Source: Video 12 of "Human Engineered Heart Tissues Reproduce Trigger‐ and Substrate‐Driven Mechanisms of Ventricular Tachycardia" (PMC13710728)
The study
The authors build millimetre-scale heart tissues (about 4 mm long) from human iPSC-derived cardiomyocytes and cardiac fibroblasts in collagen, held between two pillars, and map their electrical activity under conditions meant to model ventricular arrhythmia.

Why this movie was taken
It compares one tissue before (left half) and within 5 min after (right half) focal freezing of its left head with a liquid-nitrogen-chilled copper pipe. Tissues are in standard Tyrode's solution with blebbistatin to suppress contraction, and paced at 1 Hz at the right head. In each half, top row: voltage (RH-237) and calcium (Rhod-2) signals, scaled 0-1, blue low to red high. Middle row: Hilbert phase of each (-π to π). Bottom row: trajectories of any phase singularities (PS, candidate rotor centres) in voltage, and a table of their times, for the whole recording. Numbered circles mark detected PS; the black disc is the excluded cryoinjured area. Recorded at 1000 frames/s; the clock runs from 0 to about 9967 ms. No scale bar.

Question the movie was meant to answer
Does a local injury change how electrical and calcium activity spread through the tissue, and if so how and where?

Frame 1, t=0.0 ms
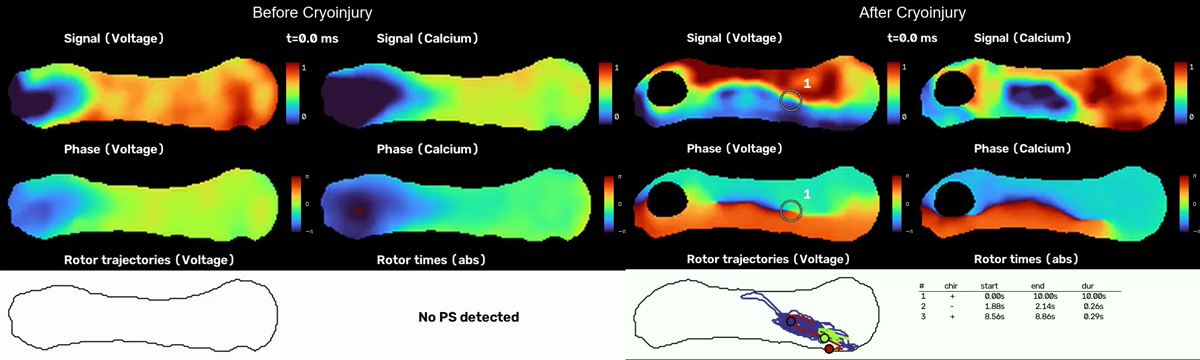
Human iPSC-derived cardiomyocytes, mixed with cardiac fibroblasts in collagen between two pillars, form an excitable sheet. Normally each action potential passes to neighbouring cells through gap junctions, and depolarisation opens L-type calcium channels, triggering calcium release from the sarcoplasmic reticulum. RH-237 reports the voltage and Rhod-2 the calcium that follows; blebbistatin blocks the contraction that calcium would otherwise drive. The experiment asks whether killing cells in the head opposite the pacing site changes this spread.

Before injury, the tissue is conducting one paced beat as a single wave. The paced head and shaft are already depolarised, with calcium raised, while the far head is still low in both. Phase changes smoothly along the tissue, and that head's centre lags its rim, so it is probably the last to be excited. No singularity is detected.

After injury, excitation is already re-entrant at time zero. Cells along one long side are depolarised while those opposite are near rest, and the sharp phase boundary between them runs lengthwise to singularity 1. Calcium is patchy too, low in mid-shaft. The whole-recording summary lists this singularity for all 10 s, wandering in the shaft and paced-side half, so its core is not pinned to the frozen region. How it started lies outside the recording.

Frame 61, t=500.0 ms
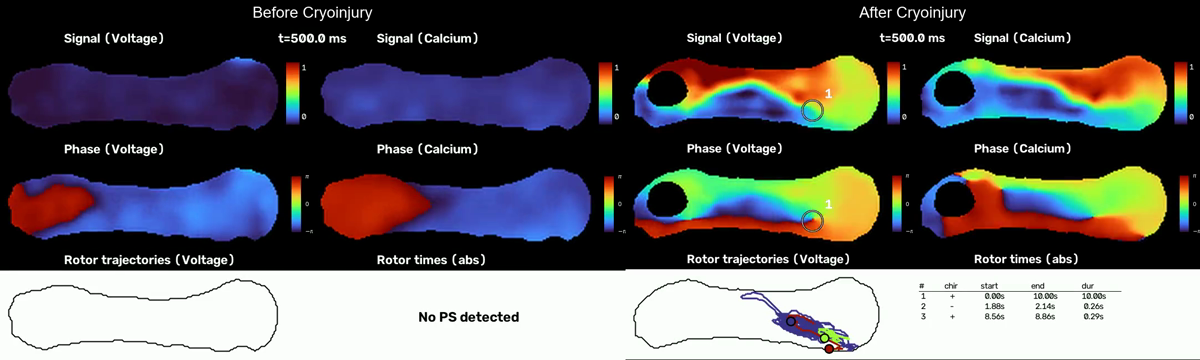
Before injury, the cardiomyocytes complete one ordinary beat and rest. The far head catches up with the rest of the tissue, and voltage is down to about 20-30% of the scale by about 170 ms. Calcium stays raised longer, probably because SERCA and sodium-calcium exchange clear it more slowly than potassium currents repolarise the membrane. By 500 ms both are low, awaiting the next stimulus; the phase edge left in the far head is phase wrapping in quiet tissue, not a wavefront.

After injury, the tissue never rests as a whole. Depolarisation runs along one long side to the injured head, then crosses both the shaft and the surviving cells around the frozen area, returns along the opposite side, and crosses the paced head. This takes about 500 ms, roughly twice the pacing rate, so each wave probably re-excites cells that have just recovered. Calcium follows with a lag. Singularity 1 appears briefly on the first long side at 17-33 ms, probably because phase is unreliable at the recording's start, then lies in the shaft and shifts toward the paced head. Its marker drops out briefly while rotation continues, probably a detection lapse.

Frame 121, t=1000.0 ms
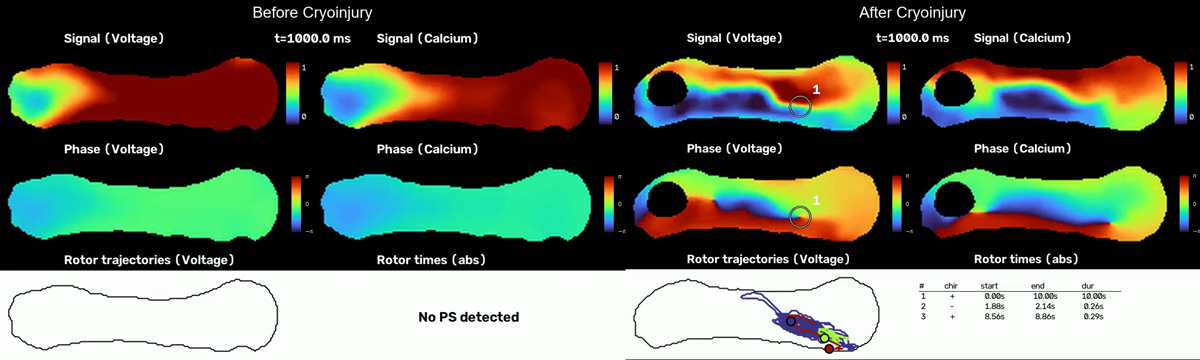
Before injury, the cardiomyocytes rest until the next stimulus, then fire together. Voltage and calcium stay low through 917 ms, and the phase patches are still wrapping in quiet tissue. By 1000 ms the paced head and shaft are depolarised with calcium raised. The far head's centre again lags its rim, as at time zero, so the tissue follows 1 Hz pacing with a repeatable route.

After injury, the same circuit completes another turn. Depolarisation moves to the opposite long side by 750 ms, crosses the paced head by 917 ms and returns along the first side by 1000 ms. The wave now sits slightly behind its 500 ms position, so this turn took about 500 ms or a little longer, not less. If stimuli arrive at the same clock time here, they probably meet already excited, refractory cells and cannot reset the circuit.

Singularity 1 moves back toward mid-shaft and returns, so its earlier drift was meandering. Its marker lapses again while rotation continues.

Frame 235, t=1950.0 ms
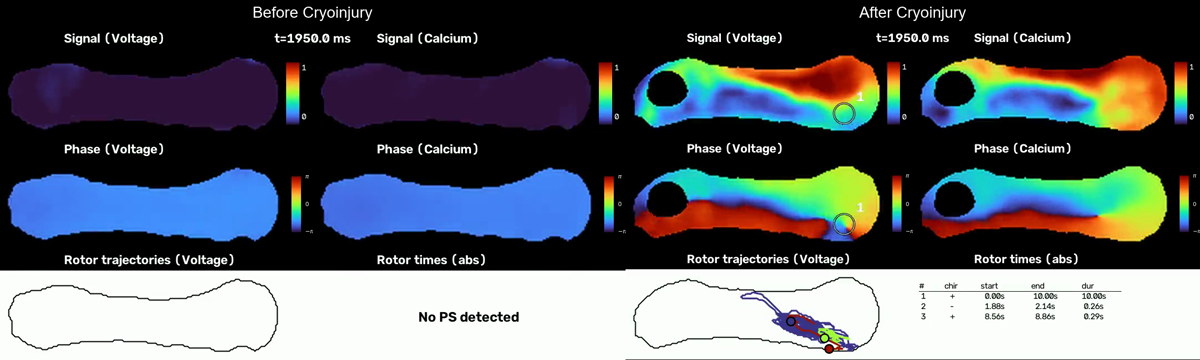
Before injury, the cardiomyocytes recover throughout the tissue and then wait for the next stimulus. Voltage is only about half recovered at 1167 ms, when the whole tissue is repolarising nearly together. The first beat looked faster, probably because the start of the recording distorts its trace. Voltage is low by 1467 ms, while calcium, still about a fifth raised there, reaches baseline only around 1800 ms.

After injury, excitation makes nearly two turns, at about 500 ms each: cells where the first long side meets the injured head fire near 950, 1450 and 1950 ms. Cells are thus re-excited at an interval when, under 1 Hz pacing, this tissue still held some calcium; that probably limits how fully their calcium handling resets.

Singularity 1 shuttles between mid-shaft and the paced head. From 1883 ms a small extra phase boundary forms at the paced head's edge, and a second marker of opposite chirality appears there at 1883, 1917 and 1933 ms, very close to singularity 1. This may be a local wavebreak making a short-lived pair, although weak signal at the edge could do the same. By 1950 ms label 1 sits on the edge break rather than at the shaft pivot, so part of its movement is probably a label jump.

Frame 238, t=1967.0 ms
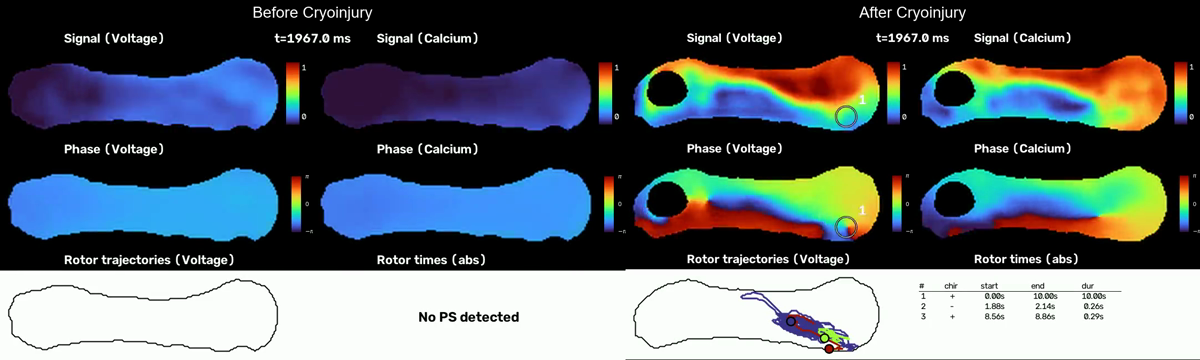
Before injury, the cardiomyocytes begin their next paced beat. In 17 ms, voltage rises from baseline to a low level across the paced head and most of the shaft, while much of the far head stays near rest. Calcium has only begun to rise, most clearly in the paced head, as expected if calcium-channel opening and sarcoplasmic reticulum release follow the upstroke. Phase advances smoothly from the paced end with no break, so the tissue starts uniformly recovered. The rise is shallow and nearly simultaneous along millimetres of tissue; fast conduction, or direct capture of a wide region by the stimulus, probably explains this in part, but filtering of the signal could also blur a sharper wavefront.

After injury, the circuit advances only a small fraction of its turn. Depolarisation strengthens along the same long side and reaches further around the frozen area's margin, while the opposite side remains largely low. Label 1 barely moves and stays on the small phase break at the paced head's edge. The second marker is absent in these two frames although the break persists, so detection of a local wavebreak there is intermittent.

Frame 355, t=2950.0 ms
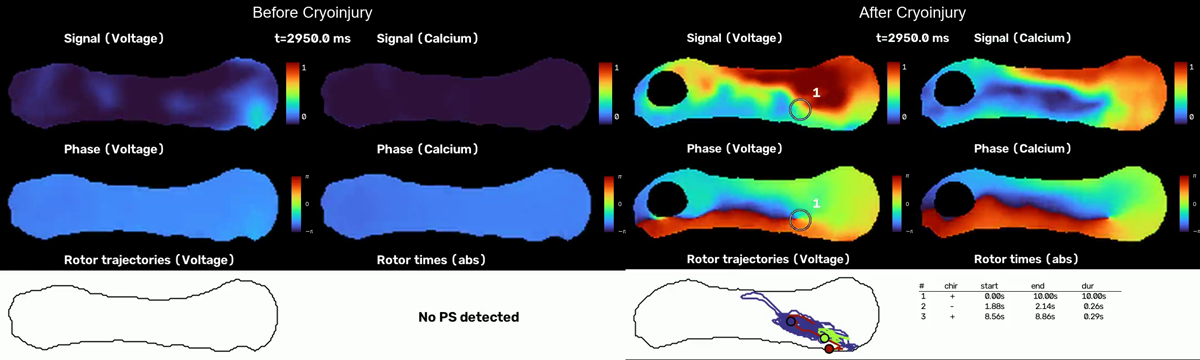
Before injury, the cardiomyocytes complete one paced beat. Voltage and calcium rise throughout the tissue; by 2133 ms voltage is already lower than calcium on their own scales. Voltage is low by 2467 ms, while calcium nears baseline around 2783 ms. The faint rise at the paced head's edge at 2950 ms is no clear upstroke, since a similar one appeared during rest.

After injury, excitation makes about two turns, at roughly 490-500 ms each. At 2133 and 2633 ms, phase progresses from the first long side across the shaft itself as well as around the frozen area. The wave runs the shaft's length along the first long side in about 80 ms, but takes roughly 200 ms to cross its much narrower width. Conduction is therefore very slow, or the wave is held up by unrecovered cells, in the crosswise direction. The wave then returns through the paced head, and calcium pivots nearby. The circuit probably turns around a functional core of refractory cells.

A second marker, opposite in chirality, recurs beside singularity 1 at the paced head's edge until about 2117 ms. It and the extra phase break are gone by 2300 ms, while singularity 1 moves back into the shaft. Any local wavebreak therefore did not last.

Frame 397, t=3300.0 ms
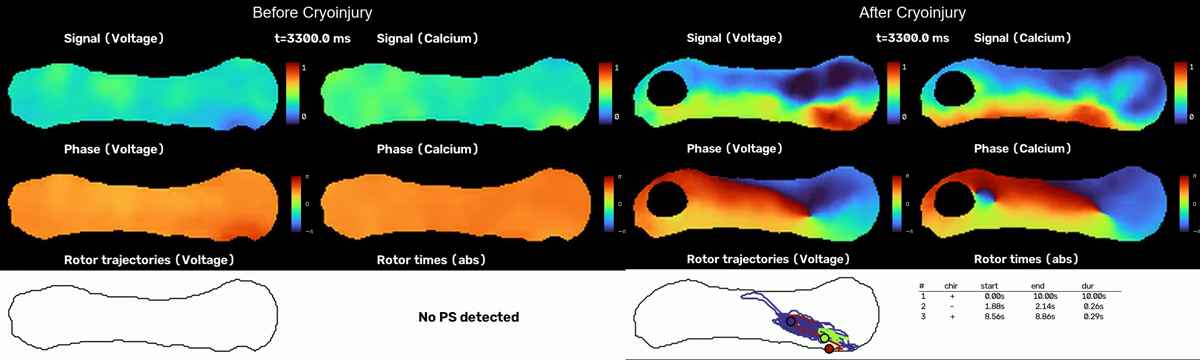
Before injury, the cardiomyocytes fire another paced beat between 2950 and 3000 ms, again with the far head's rim excited before its centre; edge cells may be better aligned for conduction. Voltage then falls quickly to just over half by 3133 ms and more slowly to about a third by 3300 ms, nearly together everywhere, as calcium declines from a later peak. Uniform recovery leaves little recovered tissue beside excited tissue for a wave to re-enter.

After injury, the circuit completes roughly two-thirds of a turn. Depolarisation crosses the shaft to the opposite long side by 3183 ms, then reaches that side of the paced head by 3300 ms. The paced head repolarises through 3067 ms with no new upstroke, so nothing there resets the circuit.

Calcium phase also breaks beside the frozen area from about 3050 ms, while voltage shows at most a small kink there early on. Damaged border cells may handle calcium abnormally, although weak signals also make phase unreliable. Singularity 1 shifts into the shaft and back; its marker lapses while the phase pivot persists.

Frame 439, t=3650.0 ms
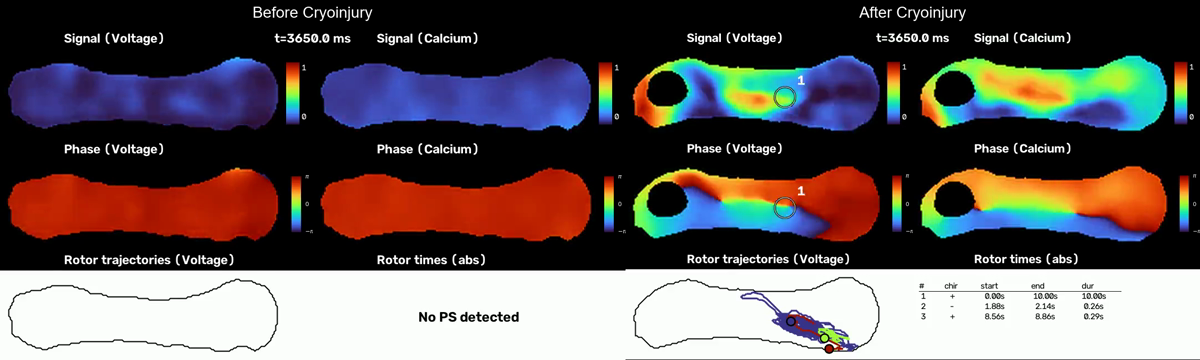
Before injury, the cardiomyocytes finish recovering and rest: voltage is low by about 3467 ms, while calcium nears baseline around 3600 ms.

After injury, re-entry closes another turn. Depolarisation sweeps around the paced head by 3367 ms and runs along the first long side to the injured end by 3467 ms, with calcium peaking about 50 ms later in the paced head. From 3533 ms it turns inward across the shaft, while the paced head repolarises and is low by 3650 ms, probably ready to be excited again.

Near the injury, the wave becomes uneven. Cells around the frozen area's outer side and in mid-shaft depolarise, but a strip between them stays low, and voltage phase breaks along it. Damaged, poorly coupled border cells may be blocking or delaying conduction, though weak signal could also scramble phase; neither a singularity marker nor a matching calcium-phase patch appears. Singularity 1 moves from near the opposite edge toward the shaft's midline, so the main pivot remains away from the injury.

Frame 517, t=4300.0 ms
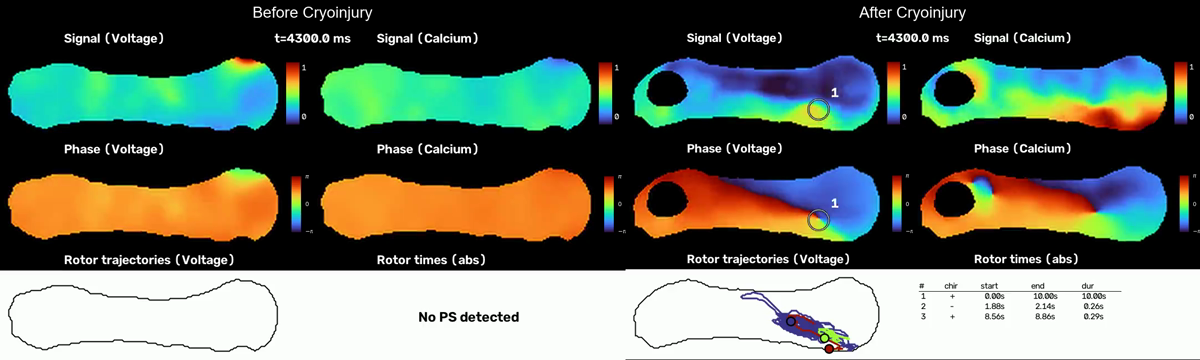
Before injury, the cardiomyocytes rest, then conduct one more paced beat. At 3967 ms voltage is rising from the paced head into the shaft while the far head stays at rest; by 4083 ms the far head is the most depolarised, as expected if it fired last, and calcium is high everywhere. Voltage falls to about a third by 4300 ms, with calcium similar or slightly higher. A strong voltage rise at the paced head's edge has no matching calcium rise and has not spread, so it is probably edge or electrode-related signal, not an extra beat.

After injury, re-entry makes about one and a third turns, at roughly 500 ms each, although cells on the opposite side fire early on this pass, about 430-470 ms after their last upstroke. The paced head is already depolarised from 3867 ms, so a stimulus near 3960 ms would probably find it refractory. The voltage-phase break near the injury outlasts the previous pass and fades by about 4050 ms; it is absent at 4083 ms, suggesting intermittent block or noise. A calcium-phase break returns there by 4300 ms, while the main calcium pivot stays near singularity 1, now closer to the paced head.

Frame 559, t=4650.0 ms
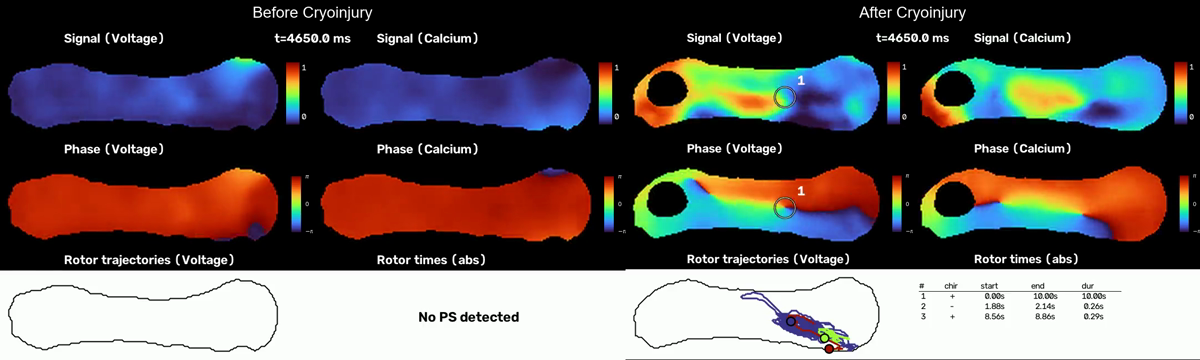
After injury, the re-entrant wave travels most of another turn. Cells at the paced head's outer rim and along the first long side depolarise by 4367 ms, ahead of the head's centre, and excitation reaches the injured end by 4467 ms. From 4533 ms it moves inward across the shaft while the paced head repolarises. Calcium follows, and by 4650 ms is highest around the frozen area and in mid-shaft. The wave reaches the injured end 1000 ms after its 3467 ms arrival, so two turns averaged about 500 ms.

The voltage-phase break beside the injury returns at 4600 and 4650 ms, in the same place and part of the turn as at 3650 ms. Recurrence favours slow or blocked conduction at the damaged border over random noise, though no singularity is marked there. Singularity 1 again moves toward mid-shaft, away from that border.

Before injury, the cardiomyocytes finish recovering, voltage before calcium. The paced head's edge voltage signal fades without spreading, supporting a local signal effect rather than an extra beat.

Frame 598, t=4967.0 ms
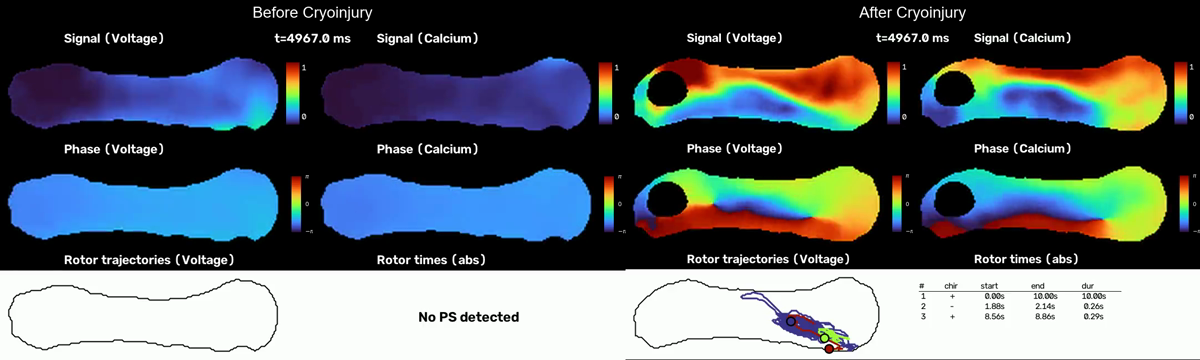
Before injury, the cardiomyocytes rest and then start another paced beat. At 4967 ms voltage is rising from the paced head along the shaft while the far head stays at rest, the same stage as at 1967 and 3967 ms, so capture at 1 Hz is regular. Calcium has barely begun to rise.

After injury, the re-entrant wave completes its return half. Depolarisation fills the opposite side of the shaft by 4700 ms, enters the paced head from that side by 4817 ms, sweeps its rim by 4867 ms and runs back along the first long side to the injured head by 4967 ms, with calcium following. That is again 500 ms per turn. The paced head is already depolarised when a stimulus would arrive, so it is probably refractory. Yet a turn so close to half the pacing interval leaves some entrainment by pacing possible.

The small voltage-phase break beside the frozen area lingers to 4817 ms, then vanishes without seeding a second rotor. Singularity 1 shifts back toward the paced head; its marker lapses, but the pivot persists.

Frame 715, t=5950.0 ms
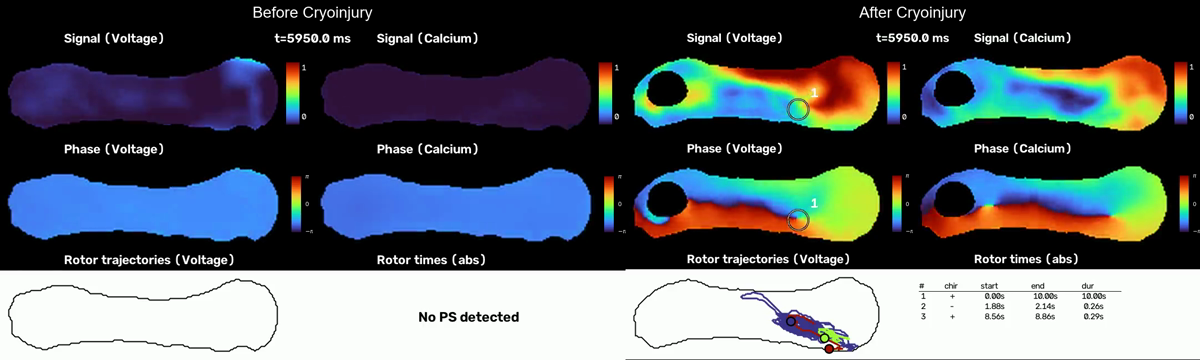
After injury, the re-entrant wave makes two more turns. Depolarisation fills mid-shaft and the injured head by 5133 ms, enters the paced head along the opposite side by 5300 ms, and is back along the first long side at 5467 and 5950 ms. At 5400-5433 ms voltage and calcium patterns on the injured side jump together and flip between frames, faster than cells can recover. This is probably movement or recording noise; the same circuit reappears by 5467 ms.

The two turns are not identical. Mid-shaft calcium peaks near its maximum at about 5133 ms but only about two-thirds as high at 5716 ms, when that turn reaches the same stage. The opposite side also fires late, about 570 ms after its last upstroke. On this weaker turn a strip by the frozen area stays low at 5633 ms and calcium phase breaks there without a clear voltage break. Cells may alternate between full and incomplete calcium release, as rapidly driven cardiomyocytes can, but the disturbance just before could contribute. Singularity 1 keeps shuttling between shaft and paced head.

Before injury, the cardiomyocytes complete one uniform beat and recover fully, with calcium at baseline by 5950 ms.

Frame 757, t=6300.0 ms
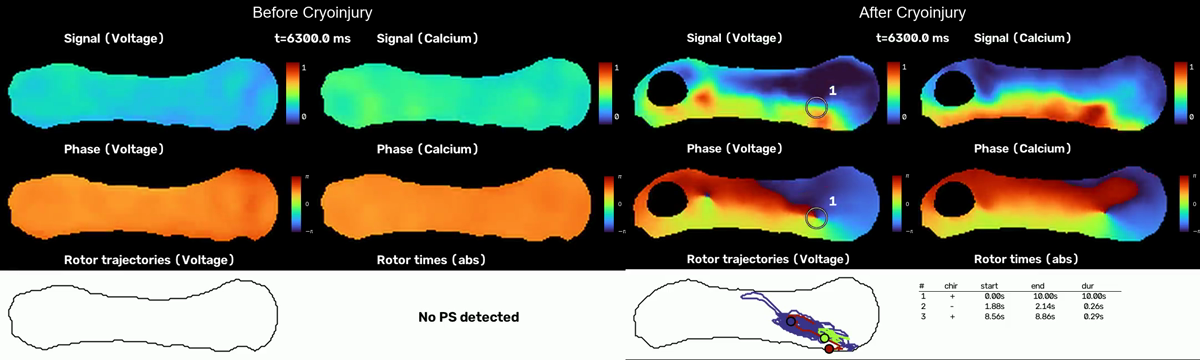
After injury, the re-entrant wave travels about two-thirds of a turn. Cells along the first long side are depolarised at 6000 ms; excitation then spreads into mid-shaft and around the outer side of the frozen area while the paced head repolarises. It fills the opposite side of the shaft by 6233 ms and is only reaching the paced head from there at 6300 ms, an earlier stage than at 5300 ms. Turns now take about 517-525 ms, so the wave has begun to slip behind the 1 Hz clock.

Mid-shaft calcium peaks at about 0.8 of its scale near 6216 ms, above the weaker turn before it but below the peak at 5133 ms. This full-weak-fuller sequence fits beat-to-beat calcium alternans, though the difference is modest. A small voltage-phase break forms beside the frozen area from about 6100 ms on this stronger turn too, without a marker; calcium phase there is smooth by 6233 ms. Border disturbance therefore does not simply follow the calcium alternation.

Before injury, the cardiomyocytes conduct the next 1 Hz beat. The far head's edges fire before its midline at 6000 ms, then the whole tissue repolarises nearly together, with calcium declining later.

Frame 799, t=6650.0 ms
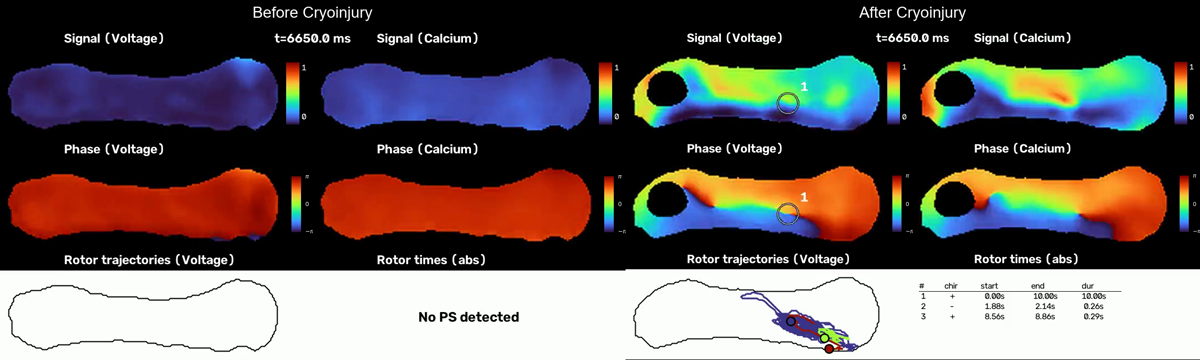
After injury, the re-entrant wave completes its return through the paced head and starts across the shaft again. Depolarisation sweeps that head's rim by 6367 ms, runs along the first long side to the injury by about 6483 ms, roughly 530 ms after the last pass, and turns inward by 6600 ms while the paced head repolarises. Calcium follows. Singularity 1 shifts toward mid-shaft as before.

By 6650 ms, calcium is high on the frozen area's outer side and rising in mid-shaft, but low in the strip between, where both voltage and calcium phase break without a marker. This resembles 3650, 4650 and 5633 ms, so a poorly recovering border may conduct or release calcium less fully on some turns. Mid-shaft calcium is close to its 5633 ms level and has not yet peaked, so this frame neither confirms nor excludes another weak release. Two turns now take about 1030 ms rather than 1000 ms, so stimuli at 1 Hz are unlikely to be setting the timing of each turn.

Before injury, the cardiomyocytes recover uniformly, voltage before calcium; the paced-edge voltage signal again fails to spread.

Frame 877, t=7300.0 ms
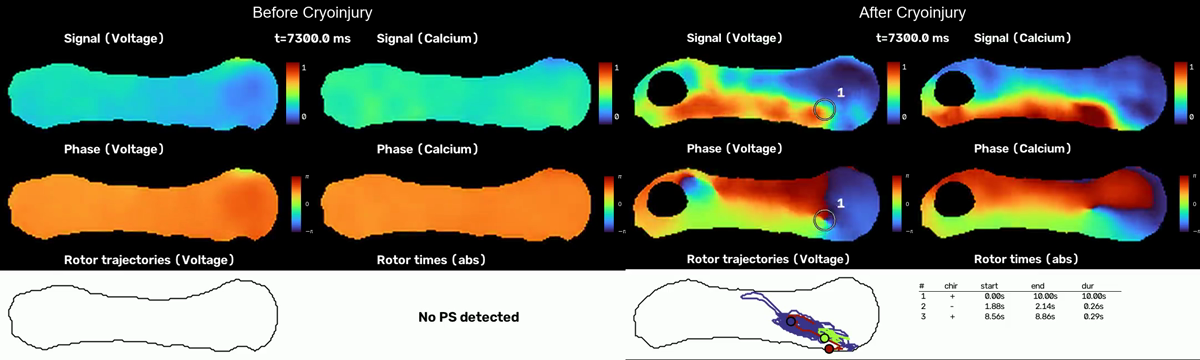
After injury, the re-entrant wave completes one turn and part of the next. Depolarisation fills the opposite side of the shaft by 6767 ms, reaches the paced head's rim, and runs along the first long side by 6967 ms. It crosses the shaft and is back on the opposite side by 7300 ms, but a little less advanced than at 6300 ms. Each turn takes about 517 ms, so the wave keeps slipping later against the 1 Hz clock, which argues against steady entrainment by pacing.

Beside the frozen area, voltage phase is smooth by 6767 ms while calcium phase stays broken to 6867 ms. On the next turn voltage breaks, most clearly at 7200-7300 ms, while calcium is smooth. Voltage breaks thus occur on successive turns, against an every-second-turn explanation for conduction; calcium release may still alternate there, unless weak signal is to blame.

Before injury, the next beat excites the far head last. By 7300 ms the paced head's voltage is lower than elsewhere, so recovery probably follows activation order rather than being fully simultaneous.

